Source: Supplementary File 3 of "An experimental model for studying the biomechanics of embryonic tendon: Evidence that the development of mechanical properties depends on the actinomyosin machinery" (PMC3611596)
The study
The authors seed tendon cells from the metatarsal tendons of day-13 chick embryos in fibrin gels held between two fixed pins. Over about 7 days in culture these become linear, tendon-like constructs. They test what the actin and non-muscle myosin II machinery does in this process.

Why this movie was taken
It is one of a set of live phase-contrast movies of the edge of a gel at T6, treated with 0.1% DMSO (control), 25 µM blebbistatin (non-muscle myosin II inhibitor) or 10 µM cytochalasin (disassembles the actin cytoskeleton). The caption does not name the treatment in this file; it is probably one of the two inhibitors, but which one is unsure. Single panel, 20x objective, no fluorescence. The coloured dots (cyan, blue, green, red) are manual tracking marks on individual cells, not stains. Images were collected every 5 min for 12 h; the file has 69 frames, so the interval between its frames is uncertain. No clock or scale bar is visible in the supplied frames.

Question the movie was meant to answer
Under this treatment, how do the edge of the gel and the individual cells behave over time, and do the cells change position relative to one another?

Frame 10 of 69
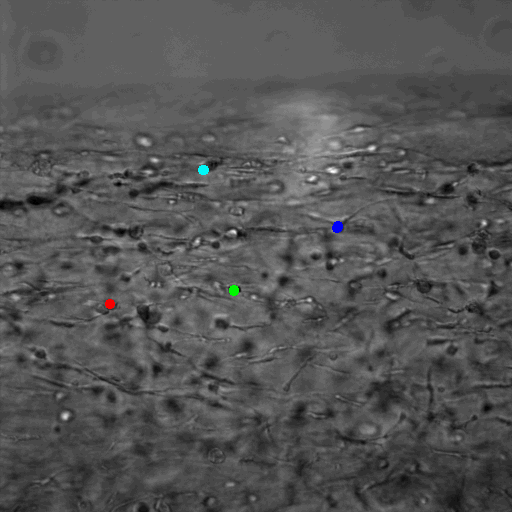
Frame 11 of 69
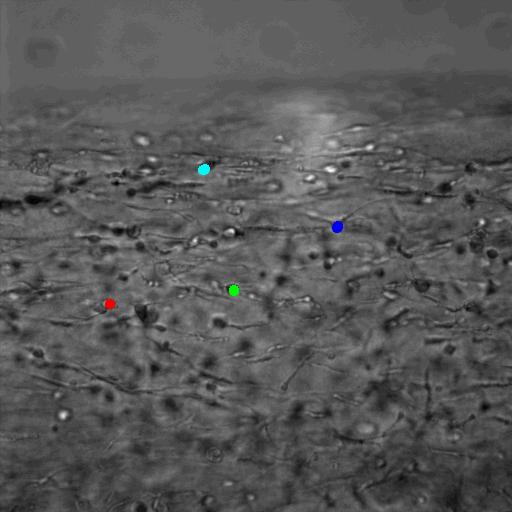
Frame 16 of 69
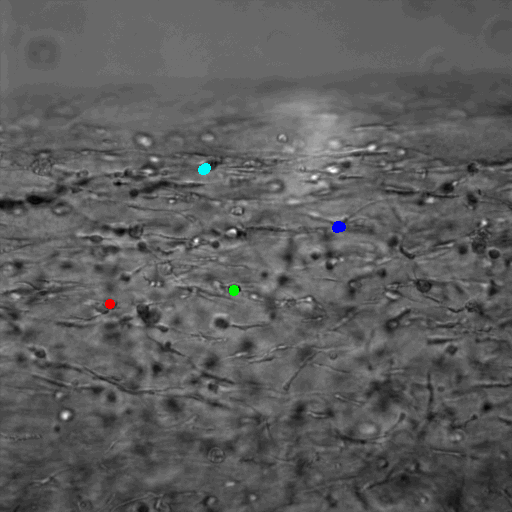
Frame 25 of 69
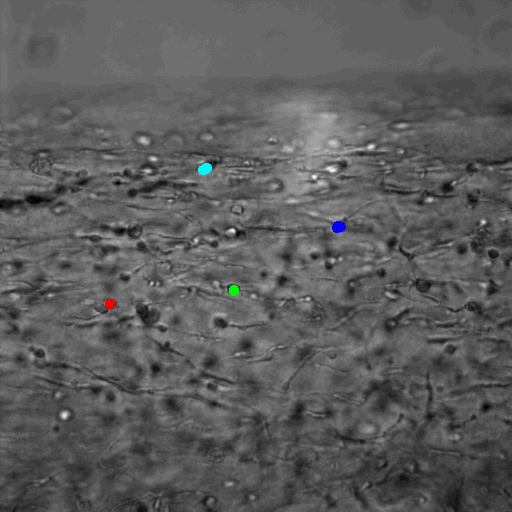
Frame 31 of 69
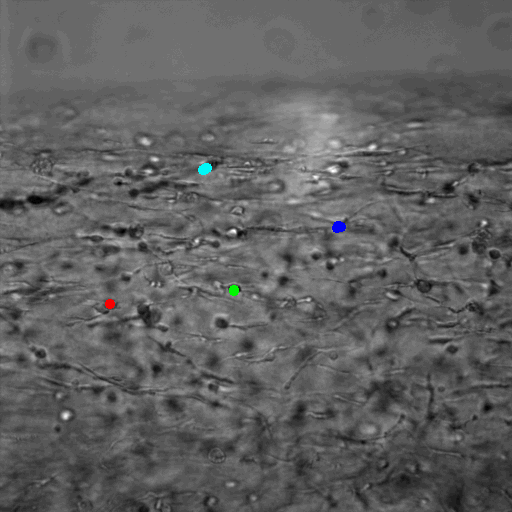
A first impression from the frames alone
Two fibroblasts crawl in opposite directions along the pin axis through stationary neighbours while the gel does not contract. Both cells alternate between a long sliver and a gathered body, each covering almost a fifth of the field width in opposite directions, while round cells between them stay put and the edge is not drawn inward. Opposite travel rules out stage drift and makes bulk flow unlikely. It is established that aligned matrix can guide cells along an axis without setting direction. I infer that the earlier tension left a track that still guides movement when pull across the construct is lost.

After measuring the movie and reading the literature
Two cells crawl in a supposedly static gel
In one tendon-cell gel treated with a drug that blocks myosin II, and which does not shrink, two cells near the gel edge each crawl about a fifth of the picture width in opposite directions, although the paper calls the cells static.

What cannot be tested comes first. The DMSO movie is too dense and too strongly contracting to score, and there is only one blebbistatin movie. Whether the drug permits, reveals or changes this crawling is therefore unknown.

The observation itself holds, for two cells. After removing a few pixels of jitter, one small bright cell near the free edge travels 97 px left and another 100 px right, each about 19% of the field. Their kymographs are unbroken, so these are not different objects coming in and out of focus. Both change between a thin sliver and a compact body. The right-hand cell leaves a small remnant that later runs forward to rejoin it, which I read as delayed tail retraction. Nine of ten measured neighbours stay within 1 px and the mean edge does not move inward, so drift and bulk flow are excluded. An independent linker finds both cells, though only in segments of 45-72 px, plus three weak streaks.

Figure 12 shows that this field is the blebbistatin gel. The paper says that in blebbistatin or cytochalasin 'the cells were static'. That fits the four marked cells but not these two. The printed stills show them at changed positions, unmarked. The stills also suggest about 10 min per frame, so roughly 80 µm at 7 µm/h; this is an estimate.

In the one cytochalasin movie the detector finds 0 movers among 183 tracks and detects 12 of 12 implanted copies of the left cell, in segments of 25-56 px. This fits a need for actin, but it compares one gel with one gel.

Each path lies within about 2° of its local texture. This is weak support for guidance: there are two tracks, texture along the edge is mostly near-horizontal anyway, and I ran no angle null. It does not show that earlier tension made a track, and the 'pin axis' is not established, since the schematic places the field at the rim of a disc-shaped gel. The cells may be on the gel's surface, where crawling without myosin II would be unsurprising. Partial or light-inactivated drug, or another motile cell type, also remain open.

Contact guidance under myosin inhibition is already published (PMC5662575), and fibroblasts in 3D fibrin with blebbistatin protruded slightly more without migrating more (PMC4623072). What is left as new is two tendon-gel cells crawling about 80 µm in a non-contracting construct, an unreported exception to a printed statement. Replicate DMSO and light-stable-inhibitor gels, with depth and registered tracks, would decide it.

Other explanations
1) Stage drift, bulk flow or gel relaxation: rejected (0.02), since motions are opposite and 9 of 10 neighbours stay within 1 px. 2) Separate bodies entering and leaving focus: unlikely (0.05), since kymographs are continuous; only the right cell's final frames defocus. 3) Debris carried in medium: unlikely (0.03), given shape cycles and slow directed travel. 4) Cells on the outer surface of the gel rather than inside: plausible (0.5), compatible with crawling; they lie in the thin outer zone and the left one passes over a round cell without moving it. Depth cannot be measured here. Surface crawling under blebbistatin would be unsurprising (established knowledge). 5) Incomplete or light-inactivated blebbistatin in these cells: possible (0.3). Blue-light inactivation is stated in PMC5662575; the gel did not contract, which argues against broad loss of drug action but not against loss in two cells. 6) A different motile cell type: possible (0.15). The cells are small and bright; the seeded cells had been propagated in monolayer, and there is no marker. 7) Ordinary crawling equally present without drug: open, because DMSO could not be scored.

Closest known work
Nearest opened: PMC5662575: HT-1080 cells on aligned fibres still orient under myosin II inhibition (80% within 10° at 50 µM blebbistatin; NIH 3T3 similar). Same: axis guidance without myosin II. Differs: cell lines on synthetic fibres, polarity and protrusion rather than long translocation, and it calls myosin II ordinarily essential for polarized migration. PMC4623072 (opened): dermal fibroblasts in 3D fibrin or collagen with 30 µM blebbistatin; in fibrin, slightly more protrusion without increased migration; in collagen, attenuated migration. Its control and drugged fibroblasts are in a PDGF gradient, not an anchored construct edge. What is left as new: two cells in one embryonic-tendon fibrin gel translocating about 80 µm under blebbistatin, against the paper's own word 'static'. Abstract only: PMC4886532, blebbistatin light sensitivity and aggregation above 10 µM; PMC4559659, chick tendon fibroblasts in fibrin constructs, no motility in abstract; PMC7552779, corneal fibroblasts in fibrin use fibronectin tracks, no myosin block in abstract.

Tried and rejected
Searched for further movers: three extra candidates of 25-29 px looked like faint streaks, not clear cells. Apparent motion near (50-140, 320) was a shift in a process, not a travelling cell. Edge activity in the cytochalasin movie is local shape or focus change without travel. DMSO relative motion was too noisy for a baseline. Frame-interval matching through Fig. 12 is only rough. Not run, because the call limit was reached: an angle null over random windows, and an implant test in the DMSO movie. Literature searches found no direct report of tendon-cell motility under blebbistatin; they cover titles and abstracts of open papers only.

